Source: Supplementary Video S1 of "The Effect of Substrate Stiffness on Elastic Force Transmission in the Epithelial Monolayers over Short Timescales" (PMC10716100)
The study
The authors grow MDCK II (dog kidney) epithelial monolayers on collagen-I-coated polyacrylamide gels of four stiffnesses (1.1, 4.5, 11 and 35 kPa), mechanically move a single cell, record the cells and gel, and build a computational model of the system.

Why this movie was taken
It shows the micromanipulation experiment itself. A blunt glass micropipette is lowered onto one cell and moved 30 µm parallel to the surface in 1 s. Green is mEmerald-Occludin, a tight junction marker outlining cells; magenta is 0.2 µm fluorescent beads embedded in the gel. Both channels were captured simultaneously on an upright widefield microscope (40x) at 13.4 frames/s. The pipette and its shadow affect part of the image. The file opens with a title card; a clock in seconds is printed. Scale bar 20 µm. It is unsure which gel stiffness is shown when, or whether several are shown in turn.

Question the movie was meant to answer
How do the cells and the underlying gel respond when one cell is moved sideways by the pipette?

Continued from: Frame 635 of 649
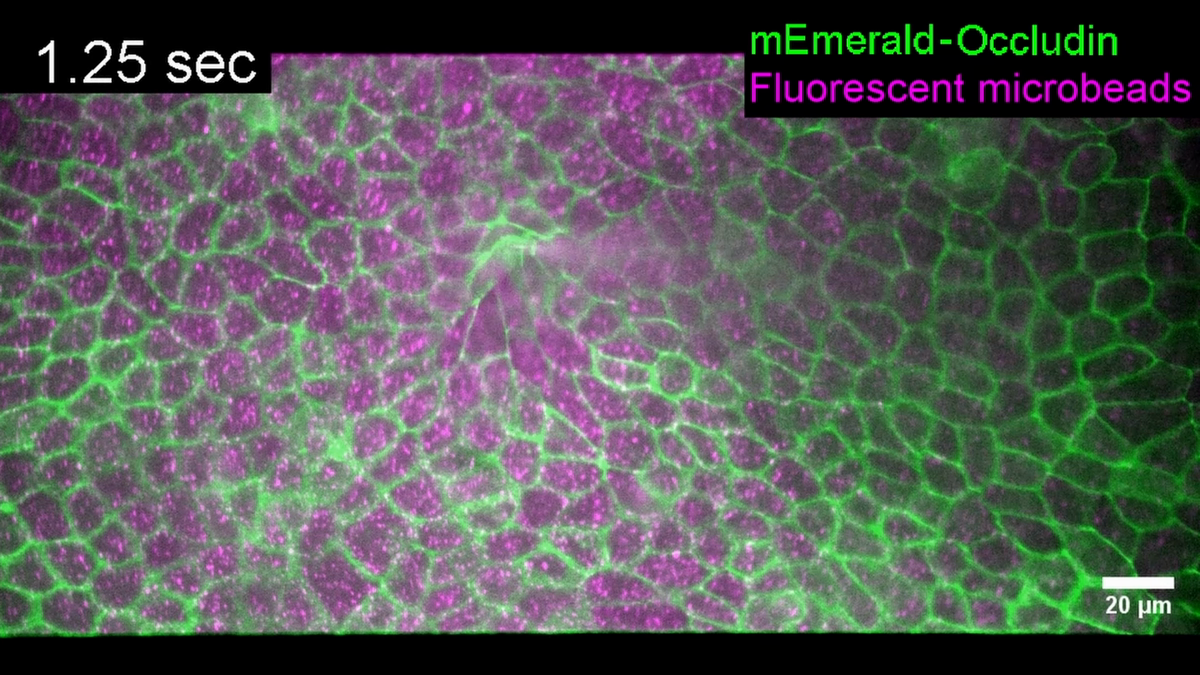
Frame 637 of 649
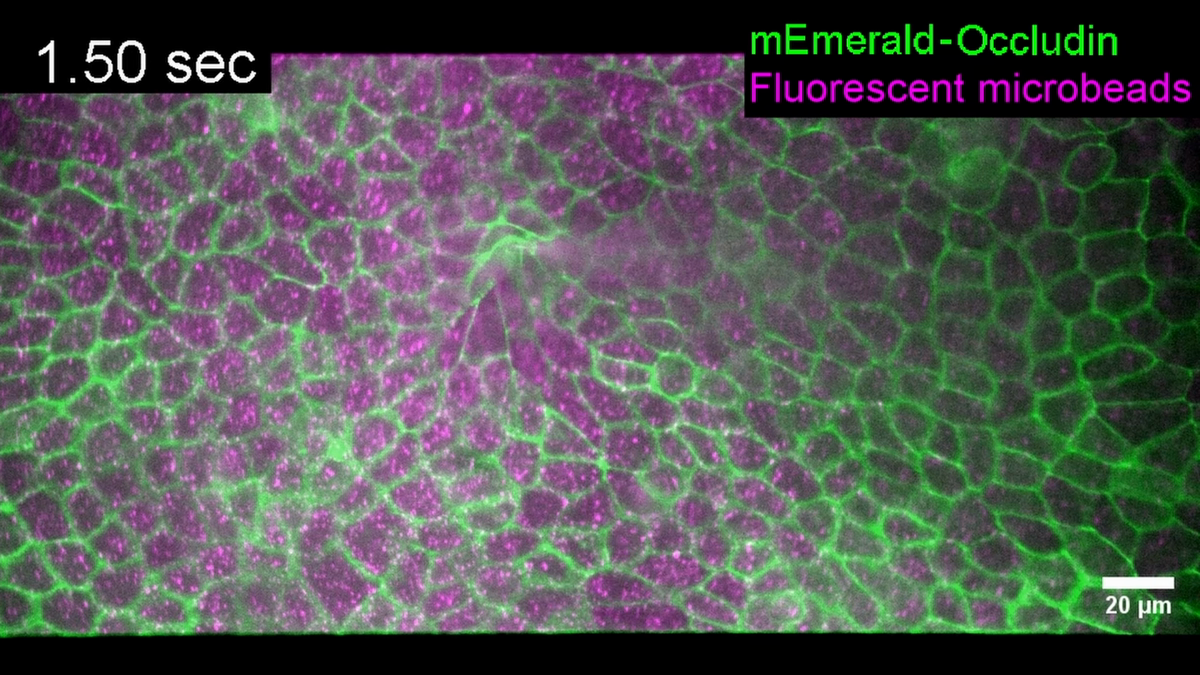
The strained monolayer on 35 kPa almost holds its shape from 1.25 to 1.50 s. The occludin fold at the tip and the narrow wedge cells stay in place, which supports the earlier reading that the pipette had stopped by 1.25 s. Just behind the starting point, however, borders ease back toward rest by about 0.2 µm and beads by about 0.3 µm, more than the jitter seen before the pull.

The direction matters: the wedges' anchored ends give back a little rather than creeping toward the tip, and their straight borders do not part. There is no sign of progressive junction failure, although slip during the pull itself remains possible. The small return probably reflects relaxation, with cytoskeleton flow, crosslinker unbinding or slight adhesion slip lowering the load on the gel; a small settling of the pipette is the other explanation. The fold does not brighten further, consistent with membrane crowded by the movement rather than ongoing occludin recruitment.

A nearly steady shape does not mean steady force. Only a force measurement or the pipette's release would show how much of the strain is elastic.

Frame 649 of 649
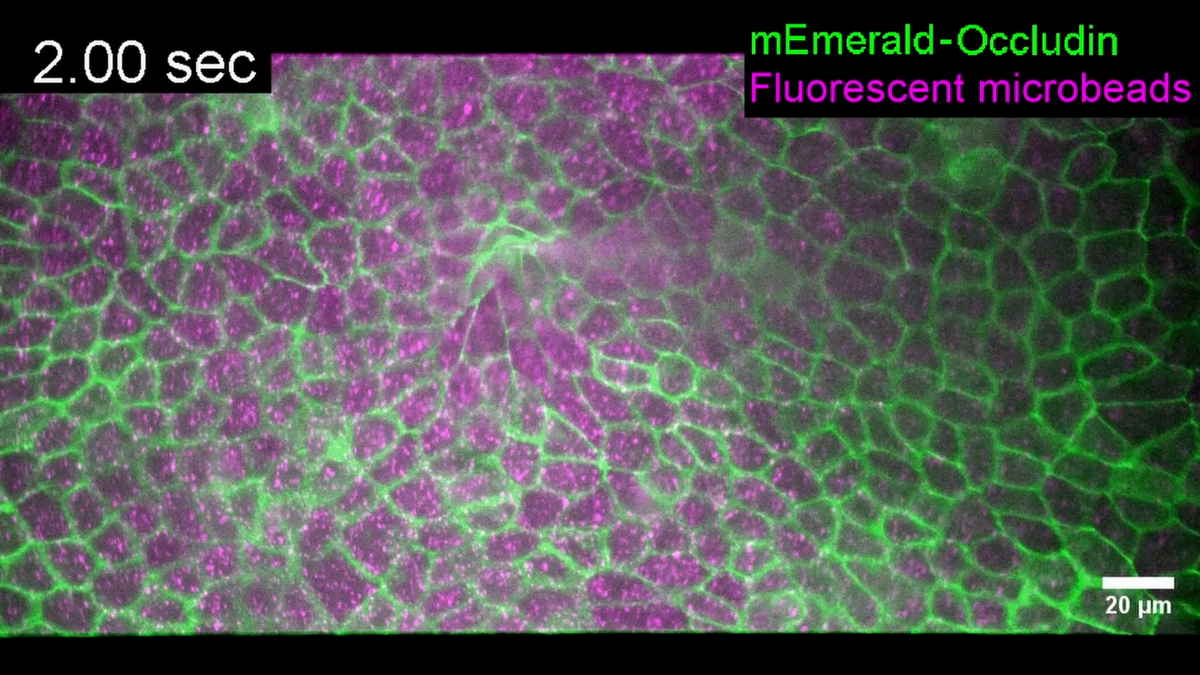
The monolayer on 35 kPa stays strained to the end, at 2.00 s, with only slight relaxation. The occludin fold at the tip and the straight-sided wedge cells hold their places, with no parting of borders. Just behind the starting point, borders have returned about 0.3 µm and beads about 0.5 µm since 1.25 s, so some load on the gel is probably relaxing under the fixed displacement, without delayed failure of junctions.

Across the four sheets, one pulled cell squeezes neighbours ahead and stretches those behind, but how far this spreads differs. Borders 25–35 µm behind the start moved about 6.6, 5.4, 1.1 and 1.7 µm on 1.1, 4.5, 11 and 35 kPa. On the two softer gels beads moved almost as much as the cells, so basal adhesions dragged the gel along; on the two stiffer gels beads moved only about 1 µm at that distance. Stiffness therefore confines the deformation, with little further effect above 11 kPa. Each gel is represented by one sheet, and recoil after release, which would show how elastic the strain is, is never seen.

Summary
MDCK II cells form a sheet in which a sideways load can pass through cell–cell junctions or down through integrin adhesions into the gel. Four monolayers are tested in turn, on 1.1, 4.5, 11 and 35 kPa gels. In each, occludin outlines form a closed network that stays still before the pull, from −1.00 s to about 0 s. The pipette then carries the contacted tissue roughly 30 µm, a little over two cell widths, by 1.00–1.25 s. Cells trailing the tip stretch into wedges or a fan, and borders crowd together at the tip; no tear is visible. On 1.1 and 4.5 kPa the gel is dragged along and strain spreads over many cells. On 11 and 35 kPa the gel hardly moves and strain stays within a few cells of the tip. The shapes then hold to 1.75–2.00 s with at most about half a micrometre of return. This is too fast for extensive junction remodelling, so the response is probably mainly passive, but release is never shown and elasticity cannot be judged.

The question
The movie largely answers this. The contacted tissue follows the pipette and neighbours behind it stretch (frames 215, 359, 503, 635 and 649, compared with resting frames 151, 293, 437 and 581). How far the motion spreads falls with stiffness: borders 25–35 µm behind the starting point move about 6.6, 5.4, 1.1 and 1.7 µm on 1.1, 4.5, 11 and 35 kPa. The gel's part can be read from the beads there, which move about 6, 5, 1 and 1 µm. So on the softer gels adhesions carry cells and gel together, while on the stiffer ones cells near the tip deform, shear or slip over an almost fixed floor. Confinement levels off between 11 and 35 kPa. Limits remain: each gel has one sheet, packing and contact differ, beads right at the tip are hidden, and cells above may refract bead light. Replicate sheets would be needed.

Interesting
First, the main change comes between 4.5 and 11 kPa rather than evenly across the series. The cells' own stiffness may lie in that range, so that the gel stops yielding first. Confidence is moderate for the step and low for the cause. Replicate sheets on gels of 6–9 kPa, with the cells' stiffness measured on each, would test it.

Second, on 11 kPa a wedge that looks empty of occludin opens behind the tip (frame 503). Faint borders still cross it and trace back to dim cells, so it is probably stretched cells with little tagged occludin, not a tear. A membrane label and a dye that enters wounded cells would confirm this.

Third, the stiff gels give back a little. Beads behind the starting point ease from about 2 to 1.4 µm on 11 kPa after 0.75 s, and by about 0.5 µm on 35 kPa between 1.25 and 2.00 s. Adhesions slipping or cytoskeletal relaxation could unload the gel; on 11 kPa the load moving away with the tip, and on 35 kPa the pipette settling, are alternatives. Confidence in the cause is low. A labelled adhesion protein and a force-sensing pipette would separate these.

